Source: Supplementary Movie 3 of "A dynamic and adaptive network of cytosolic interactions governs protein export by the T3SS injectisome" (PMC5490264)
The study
The authors tag soluble proteins of the type III secretion injectisome in live Yersinia enterocolitica and use fluorescence microscopy, pull-downs and fluorescence correlation spectroscopy to study their location, interactions and mobility.

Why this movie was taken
It belongs to a series in which EGFP-YscQ or EGFP-YscL was imaged at different exposure times; this is EGFP-YscQ at 15 ms exposure per frame, one frame every 95 ms (16 frames, so about 1.4 s if none were dropped). YscQ is the C-ring protein on the cytosolic side of the injectisome; the EGFP fusion replaces the native gene on the virulence plasmid. The single grey channel is taken to be EGFP fluorescence (brighter means more EGFP-YscQ). The image is a very small crop, 30 by 43 pixels, with no printed clock, label or scale bar. Calcium condition, further mutations and pixel size are not stated for this movie.

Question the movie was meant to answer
How is EGFP-YscQ fluorescence distributed in the bacterium at this short exposure, and does the distribution change from frame to frame?

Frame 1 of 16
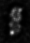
This is probably a single *Yersinia enterocolitica* cell, or a pair late in division, carrying type III secretion injectisomes: needle complexes that cross both membranes and export effector proteins. On the cytosolic side, YscQ works with YscK, YscL and the ATPase YscN, which are thought to help recruit and prepare export cargo. Other work shows that YscQ also exists as a soluble pool and exchanges with injectisome-bound YscQ with a half-time of about one minute during secretion and two minutes without it (PMC4295842). Injectisomes should therefore hold still over these 1.4 s. Soluble YscQ has measured mobile states of about 1.3 and 4.8 µm²/s (PMC9769973), enough to travel roughly 0.7–1.4 µm between frames and 0.3–0.5 µm within one 15 ms exposure, so it should appear mainly as diffuse signal rather than as sharp patches.

EGFP-YscQ is now unevenly distributed. It is concentrated in one strong focus near a cell pole, a weaker focus at the opposite end, and further patches along the envelope, as expected for membrane-anchored injectisomes, singly or in clusters. One half of the cell has a nearly continuous peripheral rim, while the other is dimmer between its foci. Faint interior signal is compatible with cytosolic YscQ, though out-of-focus light could contribute, and the dark surround suggests processing that may sharpen the patches. One frame cannot separate bound from mobile protein; persistence in place will be the test.

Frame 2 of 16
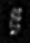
The two strongest EGFP-YscQ foci, one at each end of the cell or cell pair, stay in place over about 95 ms, as expected for YscQ docked on membrane-anchored injectisomes. The brighter one is more elongated and its peak falls by about a tenth, but the whole cell is no dimmer, so bleaching does not explain it, and exchange over one to two minutes is too slow; photon noise is likelier.

The weaker signal looks different. The nearly continuous rim has broken up: one patch near the pole has faded, others along the sides have strengthened, and faint bands now cross the interior. The earlier reading of these weaker patches as injectisomes therefore needs caution, although the side patch that brightened in the dimmer half remains close to its earlier position and may be anchored.

Soluble YscQ complexes could redistribute this far between frames. However, few photons arrive in 15 ms, and sharpening turns that noise into apparent patches: an immobile pattern with photon noise alone would vary by a similar amount. The change is therefore not evidence that YscQ moved.

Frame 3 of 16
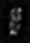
The EGFP-YscQ pattern still separates into a stable part and a fluctuating part. The two strongest foci, at opposite ends of the cell or cell pair, hold their positions for a third frame, which strengthens the case for YscQ docked on anchored injectisomes. The side patch in the dimmer half also stays near its site but loses much of its brightness, so a fixed site can flicker at this exposure.

The brightest focus gains a shoulder along the pole, where only weaker signal lay before. An injectisome could not assemble in 95 ms. The rise is larger than most swings in this cell, so passing YscQ or a weak neighbouring site is possible, although photon noise on the flank of a bright focus could also raise it.

In the other half, a compact side patch spreads into a dimmer stretch along the envelope, while the oblique band that closes the rim toward mid-cell is present for a third frame. Its persistence favours YscQ near a membrane, either where the two halves meet or on the cell's upper or lower surface, although soluble protein may add to it.

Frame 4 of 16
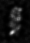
The polar EGFP-YscQ focus stays anchored while the signal around it changes. Its shoulder along the pole has gone after one frame, which argues against a steadily occupied neighbouring injectisome. The focus itself is brighter again, so its dimmer peaks in the last two frames were not loss of YscQ. It is now stretched obliquely, and a faint band joins it to the side patch of that half, whose brightest point lies nearer the pole than before. Soluble YscQ or photon noise could make this link; one frame cannot show transport along it. The focus at the opposite pole holds its place, dimmer by nearly a fifth.

In that half, the side stretch of YscQ condenses into a compact focus near mid-cell, at the position where one was seen in frame 2. This is probably an existing site resolved again rather than new assembly, which 95 ms would not allow. The oblique band across the interior is weaker, leaving a patch near the opposite side. The loss is only about a sixth, within the noise at this exposure, so it does not show that the band was mobile YscQ rather than protein at a fixed membrane.

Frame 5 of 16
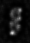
The injectisome-bound YscQ keeps its layout while the weaker signal between sites varies again. The strongest polar focus stays in place but changes from oblong to round, and the faint band joining it to the side patch has gone after one frame, so that link was not a fixed structure. The focus outline has varied throughout, so shape at 15 ms says little about how the injectisomes beneath are arranged; photon noise or mobile YscQ overlapping the docked protein could cause this. The opposite polar focus brightens without moving, so its dimming in frame 4 was not lasting loss of YscQ.

The mid-cell focus is at its site again, smaller and with its highest peak so far, which supports an anchored site, although it is now joined to a faint interior streak. In the half with the brightest pole, the side patch strengthens close to its earlier position, as a flickering fixed site would. Across from it, diffuse signal gathers nearer the envelope. In the other half, separate patches merge into a smooth rim along one side. Soluble YscQ could redistribute this far in 95 ms, but noise could look the same.

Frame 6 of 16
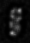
The docked YscQ at the two poles stays put, while the weaker signal rearranges again. The strongest polar focus dims until it is close to the opposite one in brightness, but earlier dips recovered, so this needs no loss of YscQ from the injectisomes.

A shoulder reappears beside it along the pole, as in frame 3. That recurrence weakens my frame 4 argument against a neighbouring injectisome: a dim fixed site that often drops out at this exposure is plausible again, alongside passing YscQ or noise.

The smooth rim in the other half splits into two patches, so it was not a stable continuous band of YscQ. The mid-cell focus fades and spreads obliquely inward but remains at its site for a third frame, consistent with an anchored injectisome overlapped by mobile protein. In the half with the dimming pole, one side patch stretches along the envelope, and the signal opposite becomes more diffuse and extends inward, probably soluble YscQ or photon noise.

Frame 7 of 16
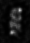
The docked YscQ keeps its layout, and the two polar foci swap rank in peak brightness: the one opposite the initially brightest pole sharpens and has the higher peak. Summed over each whole focus, the initially brightest one still holds slightly more signal, so the swap is partly a matter of compactness. Recruitment of new YscQ in 95 ms is unlikely given exchange over one to two minutes, so brightness in one frame is a poor guide to how many injectisomes lie beneath. Both foci shift slightly in the same direction, compatible with small drift or noise rather than moving injectisomes.

The mid-cell focus lies back against the envelope but is at its faintest so far. It is still at its site, so its inward spread did not last and an anchored site remains likely. The polar shoulder loses its distinct shape again, leaving its origin open.

The weaker YscQ signal in the half with the sharpened pole appears as an arc around a darker interior. In the other half, the side patch broadens inward and joins the patch opposite. Soluble complexes could redistribute this far, but noise sharpened by processing could also make such bridges.

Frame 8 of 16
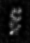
The docked YscQ at the two poles holds its place, but the polar foci swap rank in peak brightness again. The one that sharpened in frame 7 loses over a third of its peak and becomes more diffuse, while the initially brightest one rises modestly and leads once more. This reversal within 95 ms fits photon noise better than gain and loss of bound protein.

The arc of YscQ around a darker interior persists and becomes more continuous, with a stronger patch beside the dimmed pole. Several unresolved injectisomes along the envelope would explain that persistence, although the mid-cell focus now blends into the arc and its brightest part lies further inward.

In the other half, the broad interior bridge disappears, so it was not a fixed row of injectisomes. The patches on both sides remain, probably including anchored sites. An oblique band again runs from one of them toward the polar focus, much as in frame 4 although it was absent in the three frames between. It could be soluble YscQ or noise, and its return does not show transport along it.

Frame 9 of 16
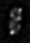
The docked YscQ at both poles shows clearly again: the two polar foci brighten together and keep their places to within a small shift. The focus that had become diffuse recovers after one frame, so its dip was not lasting release of YscQ from injectisomes, and photon noise remains the likelier cause.

The arc in that half breaks into separate patches, with the mid-cell focus again compact against the envelope and another patch on the opposite side. These returning patches probably mark anchored sites. The link between them has faded by about a third and the patch beside the pole has also weakened. Such swings can come from noise at this exposure, so one gap does not show that the rest of the arc was mobile; signal has lain along it in every frame so far. The centre of this half stays darker than its rim, as it has throughout the recent frames, consistent with YscQ lying mainly at the envelope, although processing could deepen that contrast.

In the other half, the oblique band toward the polar focus has largely gone, which favours soluble YscQ or noise over a fixed structure. The side patch it started from remains, while the patch opposite turns more diffuse.

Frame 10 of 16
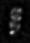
EGFP-YscQ stays docked at both poles, while the half with the darker centre shows more signal across its interior. Faint signal now spans from the mid-cell focus to the opposite side, leaving a narrower dark band in the centre and toward the pole. The centre is brighter than in the last few frames but still dimmer than the rim, so YscQ remains mainly peripheral here. Soluble complexes could enter within 95 ms, though noise or signal from the cell's upper or lower surface would look the same.

The mid-cell focus remains compact at its site, further evidence of anchoring. The patch opposite is less secure: its brightest part has moved toward mid-cell and a faint rim lies nearer the pole, so I was too confident in calling it a probable single fixed site.

That half's polar focus dims and gains a faint shoulder along the pole, much as the other pole did earlier. In the other half, the diffuse side patch condenses again while the one opposite keeps its place, both consistent with flickering injectisome sites.

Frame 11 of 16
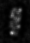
EGFP-YscQ remains docked at both poles, while the weaker signal between them looks different again; photon noise on fixed sites or mobile YscQ could each do this. The strongest polar focus becomes rounder, and a faint shoulder appears again along its pole. Recurrence there modestly favours a dim, often undetected injectisome site over chance overlap, but photon noise could still produce it.

The mid-cell focus, compact in frames 9 and 10, dims and its signal spreads obliquely inward, much as in frame 6. It recovered then, so this is not evidence of YscQ release. The patch opposite is now brightest nearer the pole and joins a rim there. Injectisomes are unlikely to move this far in 95 ms; neighbouring sites of fluctuating brightness, or soluble YscQ, would explain the shift better.

In the other half, one side patch fades strongly while the one opposite condenses and brightens. Both have fluctuated before, so this need not mean YscQ crossed between them.

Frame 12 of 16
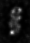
EGFP-YscQ stays docked at both poles, and both polar foci brighten and tighten together. The mid-cell focus becomes compact against the envelope again after its inward spread, as it did after frame 6. This second recovery strengthens the case for an anchored injectisome site, with photon noise or mobile YscQ around it.

Across from it, the patch changes most: its previous brightest part fades to a faint rim, while a compact patch shows nearer the pole. Strong signal lay at that position in frames 1 and 8 too, so this is a return rather than a first appearance. An injectisome is unlikely to slide that far in 95 ms, and two neighbouring sites of fluctuating brightness fit better, with redistributed soluble YscQ as the alternative.

In the other half, the side patch that had condensed dims and spreads toward the pole, while the one opposite recovers slightly. The strongest focus loses its shoulder again, leaving a dim neighbouring site possible but unproven.

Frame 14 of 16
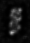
EGFP-YscQ keeps its anchored layout over these roughly 190 ms, and the patches across from the mid-cell focus again favour two neighbouring sites. The one near the pole persists through both new frames, though it broadens, and the one nearer mid-cell regains a distinct patch beside it. Seeing both at once argues against one injectisome sliding between them and fits two docked YscQ sites that flicker independently.

The strongest polar focus dims over both frames. It has no shoulder along the pole; in frame 14 it instead stretches inward, toward the side patch, while the earlier shoulder position is dark. This does not support a dim injectisome at the shoulder. Earlier recoveries mean that dimming alone does not show bleaching or YscQ release.

The mid-cell focus spreads inward but stays at its site. In frame 13 an oblique band runs from it across the boundary between the halves to the side patch beyond. This could be YscQ passing between them, protein along a membrane there, or noise. By frame 14 that band has weakened and both side patches in the half with the strongest focus are compact again near their earlier positions, while the signal that had spread toward the pole fades.

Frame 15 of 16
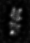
EGFP-YscQ docked at both poles stays in place while the weaker signal around it varies. The strongest polar focus rounds up and regains some brightness, so its dimming over the previous frames was not lasting YscQ release or bleaching. Its inward extension from frame 14 has gone, as its other extensions did, so none marks a steadily detected neighbouring injectisome.

In the other half, the two neighbouring patches opposite the polar and mid-cell foci are again visible together, and the one nearer mid-cell tightens, further support for two anchored sites. The interior between them and the mid-cell focus, which had been filling over the last two frames, is now the least dark of the movie so far, from soluble YscQ or noise.

In the half with the strongest focus, both side patches persist while a faint band spreads inward from one. The signal linking the two halves weakens, leaving a darker gap. A division septum could limit exchange there, but one frame cannot distinguish that from fluctuation.

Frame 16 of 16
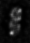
EGFP-YscQ ends the movie as it began, docked at both poles with a weaker signal that fluctuates between them. The strongest polar focus is compact and the opposite one slightly brighter, both at their usual sites. Neither pole's average brightness falls between the first and second half of the movie, so YscQ bound there shows no lasting loss over about 1.4 s.

The mid-cell focus also holds its place, with signal extending from it along the boundary between the halves. Across from it, the patch nearer mid-cell persists while its neighbour nearer the pole fades into a faint rim, as it has before; averaged over the movie both sites remain distinct, so one dim frame does not count against the second. The interior between them darkens again.

In the other half, both side patches stretch along the envelope. The gap between the halves is partly bridged, so frame 15's darker gap gives little support for a septum. Anchored injectisomes carrying YscQ account for the stable layout. A mobile pool is compatible with the rest, but fixed sites plus photon noise explain nearly all of it, so this movie neither shows nor measures that mobility.

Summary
The *Yersinia* injectisome spans both bacterial membranes and exports effectors. On its cytosolic side, YscQ works with YscK, YscL and the ATPase YscN, probably in handling cargo. Other work shows that soluble YscQ exchanges with the bound protein with a half-time of about one to two minutes, faster during secretion (PMC4295842).

Over about 1.4 s, this cell or dividing pair kept EGFP-YscQ in a fixed layout, as expected for protein docked on anchored injectisomes: one focus at each end, a mid-cell focus, two side patches in the half with the brightest pole, and an arc of patches in the other half. Both poles, the mid-cell focus and the two side patches can be found near their sites in all 16 frames. The polar foci fluctuated, even swapping rank in peak brightness at about 0.57 s (frame 7) and back at 0.67 s (frame 8), but neither showed lasting loss. Between sites the signal varied from frame to frame: bands and bridges came and went, and the centre of one half was darkest from about 0.38 to 0.76 s and least dark at about 1.33 s (frame 15). These fluctuations grow with brightness as photon noise does and are no stronger in the interior than at the docked foci, so they do not show that YscQ moved. No injectisome visibly assembled, and secretion was not measured.

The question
EGFP-YscQ is uneven: bright polar foci, weaker patches along the envelope, and faint signal inside. The underlying distribution does not detectably change. Averages of the first and second halves of the movie agree closely, even when only the weaker signal is compared (correlation 0.94), whereas a single frame matches the average of the others less well (0.64–0.83). Individual frames do look different, as when the arc of frame 8 breaks up in frame 9, or when the band reaching the strongest focus appears in frames 4 and 8 and is gone one frame later. An immobile pattern with photon noise gives changes of this size almost everywhere. In the companion EGFP-YscQ movies at 40 and 100 ms, of other cells or fields, the noise relative to brightness is about two to five times lower. A mobile cytosolic pool is known from other work (PMC9769973) and is compatible with the faint interior signal, but it is neither resolved nor excluded here.

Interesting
The strongest focus holds about 1.4 times the signal of the opposite one. It may be a cluster of injectisomes rather than one machine with more YscQ; clustered injectisomes have been seen in this species by cryo-tomography (PMC3728920). Confident of the difference, unsure of its cause; super-resolution imaging with a labelled membrane-ring protein such as YscD could test it.

The flank of that focus along the pole, brightest in frames 3 and 6, is the one place that fluctuates more than photon noise predicts. A dim flickering site or passing YscQ complexes could do this, but so could processing next to a bright focus. Low confidence; longer recordings of unprocessed frames would test it.

Opposite the second polar focus, two neighbouring patches stay distinct in averages of either half of the movie, which supports two anchored sites, each flickering. Moderate confidence; colocalizing with YscD would test it.

The envelope outline stays indented on one side between the halves, next to the mid-cell focus. If this is a division site, that injectisome may sit near a future new pole. Low confidence; a membrane dye, labelled FtsZ and longer imaging would show whether the halves separate and which daughter inherits the site.

